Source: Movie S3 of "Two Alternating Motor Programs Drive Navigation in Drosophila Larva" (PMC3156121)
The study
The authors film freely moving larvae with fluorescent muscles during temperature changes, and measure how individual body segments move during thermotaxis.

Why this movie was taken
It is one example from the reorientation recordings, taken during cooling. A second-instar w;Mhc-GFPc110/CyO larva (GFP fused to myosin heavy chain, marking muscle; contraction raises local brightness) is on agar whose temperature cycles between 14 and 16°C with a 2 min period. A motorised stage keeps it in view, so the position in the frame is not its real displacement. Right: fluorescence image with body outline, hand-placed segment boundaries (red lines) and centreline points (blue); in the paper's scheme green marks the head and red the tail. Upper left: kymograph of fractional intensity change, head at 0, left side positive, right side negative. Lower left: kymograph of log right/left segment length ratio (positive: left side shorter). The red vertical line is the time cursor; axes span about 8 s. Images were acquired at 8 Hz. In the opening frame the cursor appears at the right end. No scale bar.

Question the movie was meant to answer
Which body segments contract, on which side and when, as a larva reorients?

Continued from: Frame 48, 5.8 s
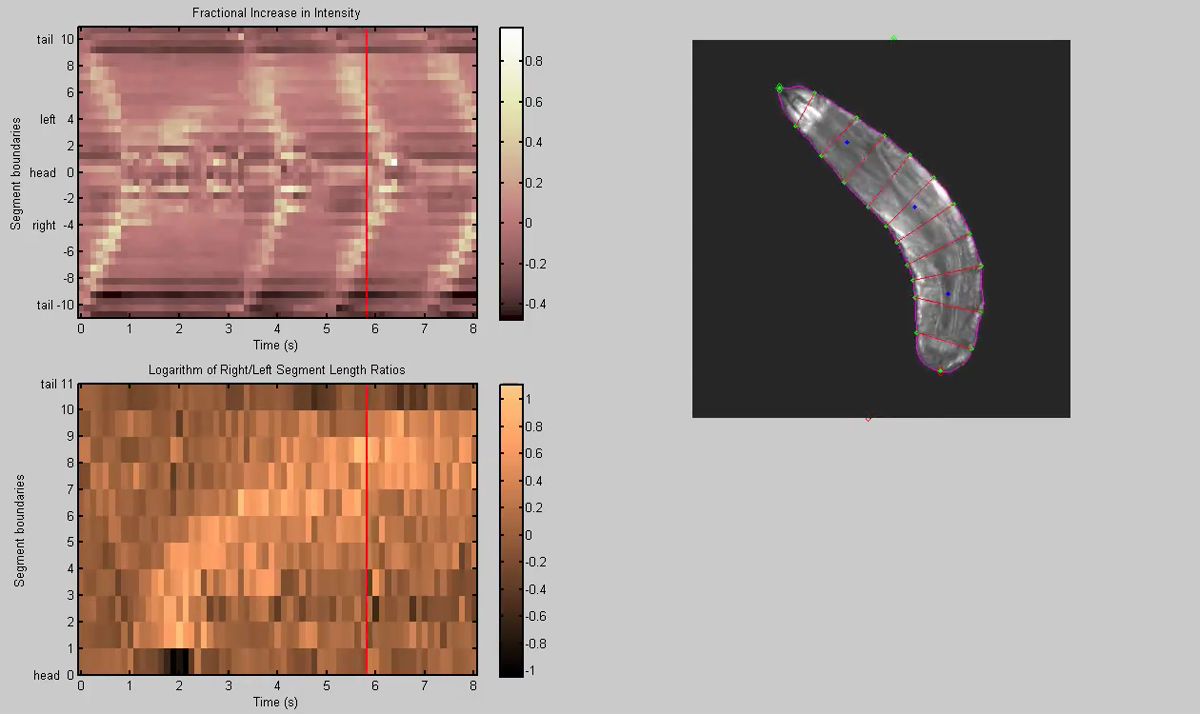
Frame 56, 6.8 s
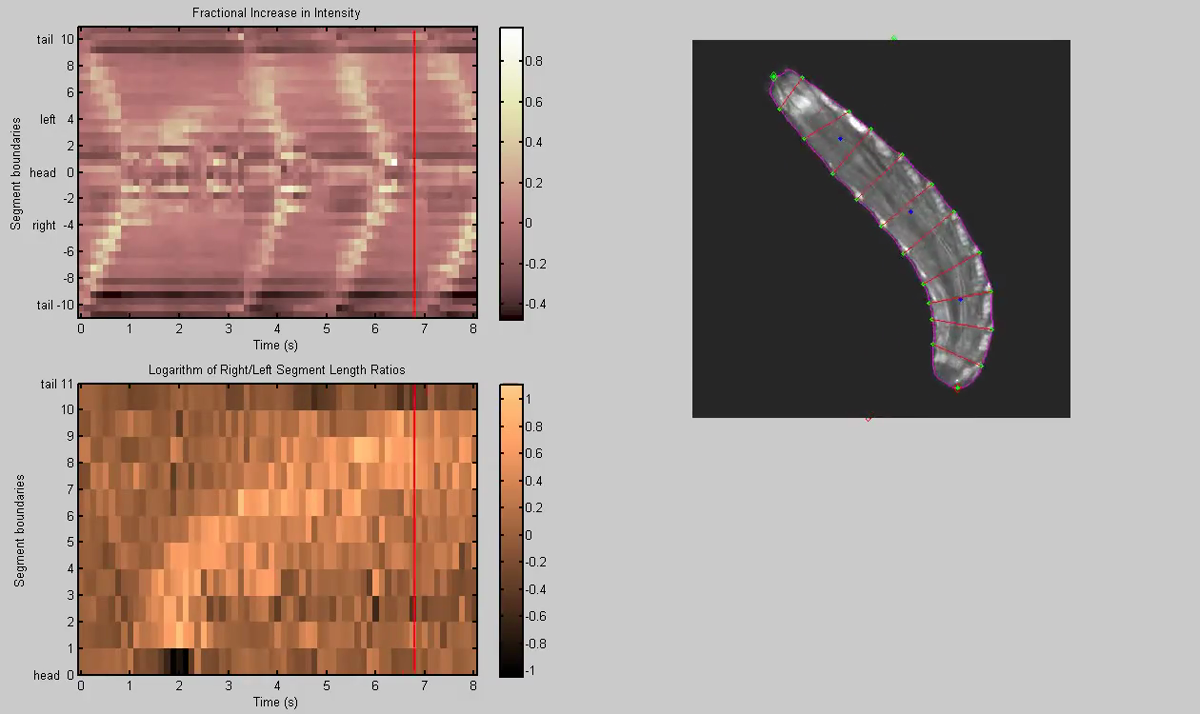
The larva completes its second stride on the new heading. The two-sided contraction wave runs from about segments 4–5 into the front by 6.2–6.4 s on the cursor, where the first segments crowd together with bright myosin-GFP, and the pointed head becomes blunt by about 6.4–6.6 s as the wave leaves. By 6.8 s these segments have lengthened, the head reaches forward and the whole body is longer. The muscles are therefore mostly relaxed between waves, and internal pressure probably helps re-extend the front.

Left shortening now lies mainly in about segments 8–9, while the middle of the body joins the straight front. Those rear segments stay folded with no wave in them: their left side is about half as long as the right, as folded as the front was in the head sweep. Yet their left myosin-GFP is only about 10% above its straight-body level, against about 40% in the front then. This fits mainly passive following of the turn, although weak left tone remains possible.

A bright right-sided patch again outlasts the wave behind the head, and again no right bend follows. Its return after each stride favours a repeatable feature such as slower relaxation or viewing angle over a steering command.

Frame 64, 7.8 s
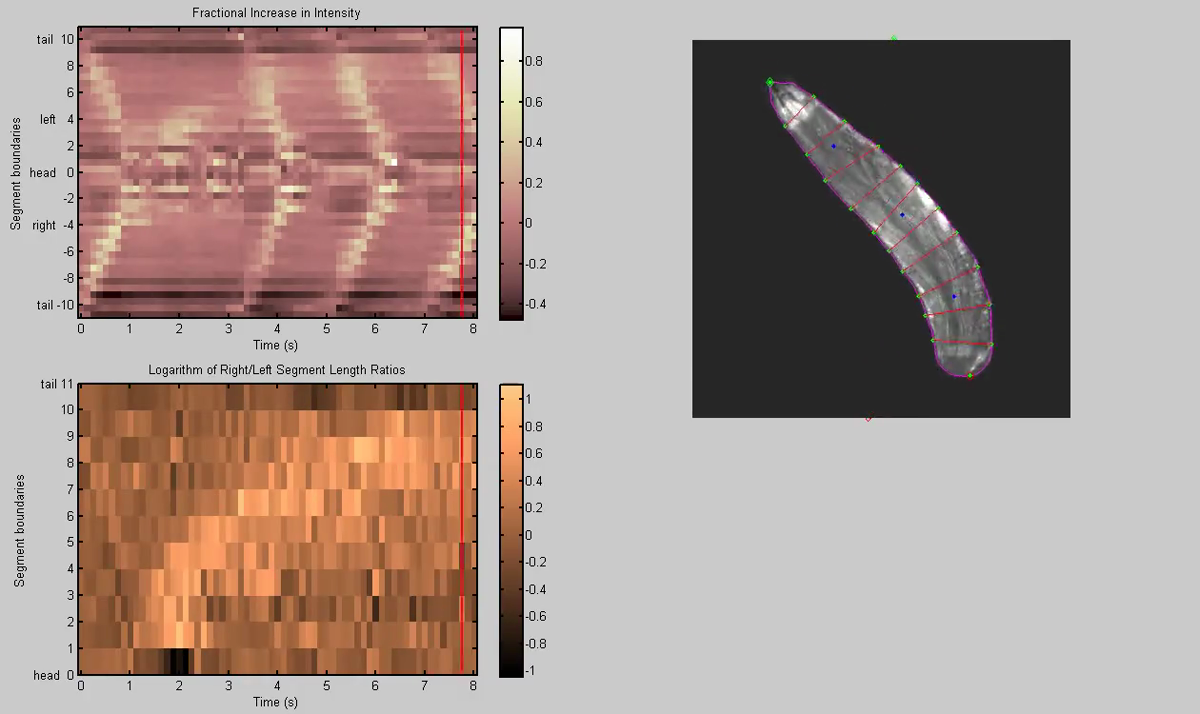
The larva begins a third stride on the new heading, once more recruiting both sides while its rear swings into line behind the front. The wave starts near the tail at about 7.1 s on the cursor, roughly 1.9 s after the last, so the crawling rhythm looks regular again. By 7.8 s bright myosin-GFP has reached about segments 5–7, and the segments behind have dimmed and lengthened.

As the tail is drawn forward, the angle between front and rear falls from about 45° to 25°, while the front keeps its heading. The right, outer edge brightens more strongly as the wave passes. Extra right contraction could help straighten the rear, but the right was also brighter in the straight crawl before the turn, so roll or viewing angle may suffice. Left shortening in about segments 8–9 weakens but does not vanish. With left brightening there limited mainly to the passing wave, passive following remains the better account.

The head narrows to a point just before the wave starts and stays narrow as it advances, with bright muscle behind the tip, repeating the pre-step pattern. So far, one-sided contraction is clear only in the front segments during the pause, while the later waves recruit both sides.

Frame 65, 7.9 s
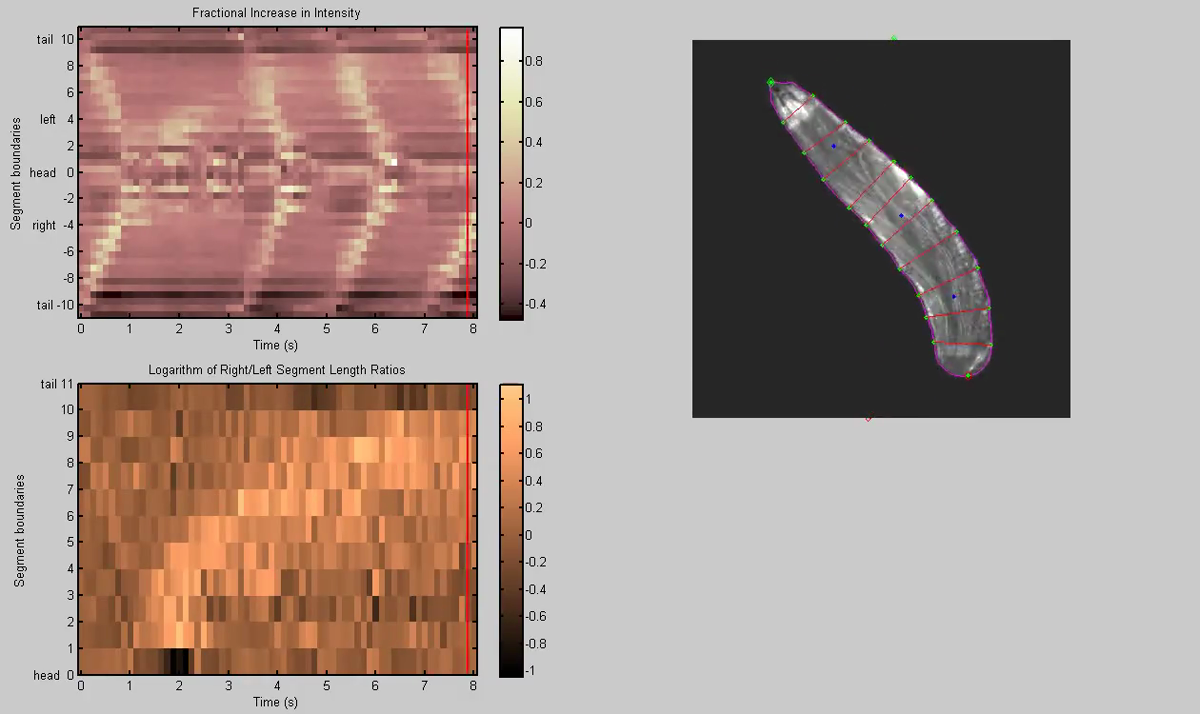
The larva carries its third stride forward by about one segment in a single image interval, the 0.1 s per segment expected from its earlier waves. The brightest myosin-GFP moves from between boundaries 5 and 7 to between boundaries 4 and 6. The segment between boundaries 6 and 7 dims and lengthens on both sides, so its left and right muscles are probably relaxing together. At the leading edge, the segment between boundaries 4 and 5 is now clearly shorter on the left and was already short on the right. This slight lag may simply be marking error.

The outer right edge is still brighter, without the rear straightening appreciably in this short step. Left shortening persists near boundaries 8–10 after the wave has passed, with little left brightening to match, so mainly passive following remains the better account.

The recording ends with the tail region still turning. The clearest one-sided contraction was in the anterior segments during the head sweep; later waves recruited both sides.

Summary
The larva crawls by passing contraction from tail to head, recruiting left and right body-wall muscles together, and turns by breaking that symmetry. After a brief display of the final image, the sequence starts with a straight larva finishing one bilateral wave (0 to about 0.9 s). Waves then stop until about 3.3 s. During this pause the front segments shorten on the left from about 1.1–1.3 s, and the head tip swings to nearly a right angle by about 2 s. Left myosin-GFP rises around segments 3–4 while the right side relaxes, so left muscles are probably contracting there. By about 2.9 s the head has uncurled to roughly 60°, and the bend centres on segments 5–6.

Waves on both sides restart at about 3.3, 5.2 and 7.1 s, carrying the larva along its new heading, which hardly changes after 2.9 s. The bend shifts from segments 6–7 to 8–9 with only weak left brightening, so rear segments probably mainly follow the front. The rear swings into line, but the recording ends at about 8 s with some 25° of bend left.

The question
The movie answers this partly. Left-sided shortening begins in the front segments at about 1.1–1.3 s, reaches about segments 2–5 by 2 s and centres on segments 5–6 by 2.9 s. Left-biased myosin-GFP brightening supports active contraction mainly in segments 3–4 and more weakly in 5. Later waves brighten both sides even within the bend, but not equally: the first stride brightens the left of segments 5–8 as much as the right or more, whereas the straight wave and the third stride brighten the right more. Left-right brightness also differs between waves in another recording of free crawling from the study, so this alone does not show steering.

Active contraction is less certain in segments 1–2, where the intensity is patchy, and in the bent rear. There the left side folds as strongly as the front did, to about half the right's length, yet brightens only about 10% against about 40%. Brightness cannot fully separate contraction from passive packing of myosin. One turn during cooling, without a comparison, cannot show that temperature caused it.

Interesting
First, left brightening drifts tailward during the pause, opposite to the crawling waves, but weakens by segment 5. A separate turning circuit might recruit segments from the front: the isolated larval nervous system makes left-right asymmetric bursts in anterior segments, separate from a posterior module that starts crawling waves (PMC9018013). In another recording from the study, with a large rightward sweep, inner-side brightening moves back strongly to about segments 6–8 before crawling resumes. I am moderately confident of the drift here, but not of its cause. Calcium imaging of left and right motor neurons during many turns of different size, and silencing single segments, would test this.

Second, the bend moves back about one segment in each of the first two strides on the new heading. This could mean that rear segments steer mainly by mechanical following. I am fairly confident of the shift, less so that it is passive, because a weak left signal outlasts the first wave in segments 7–9 and large sweeps may recruit the rear actively. Tracking segments relative to the agar, or silencing one side of the rear muscles during the bend, would test this.

Third, the head narrows within about 0.1 s of the tail's contraction in all three strides, with it in the first and slightly before it in the next two. In other work head and tail move in phase, apparently coupled through the body fluid (PMC6636753), but head muscles could act too. I am moderately confident of the pattern, less so of its cause. Faster imaging of head muscles and internal organs, with head motor neurons silenced, could separate these.

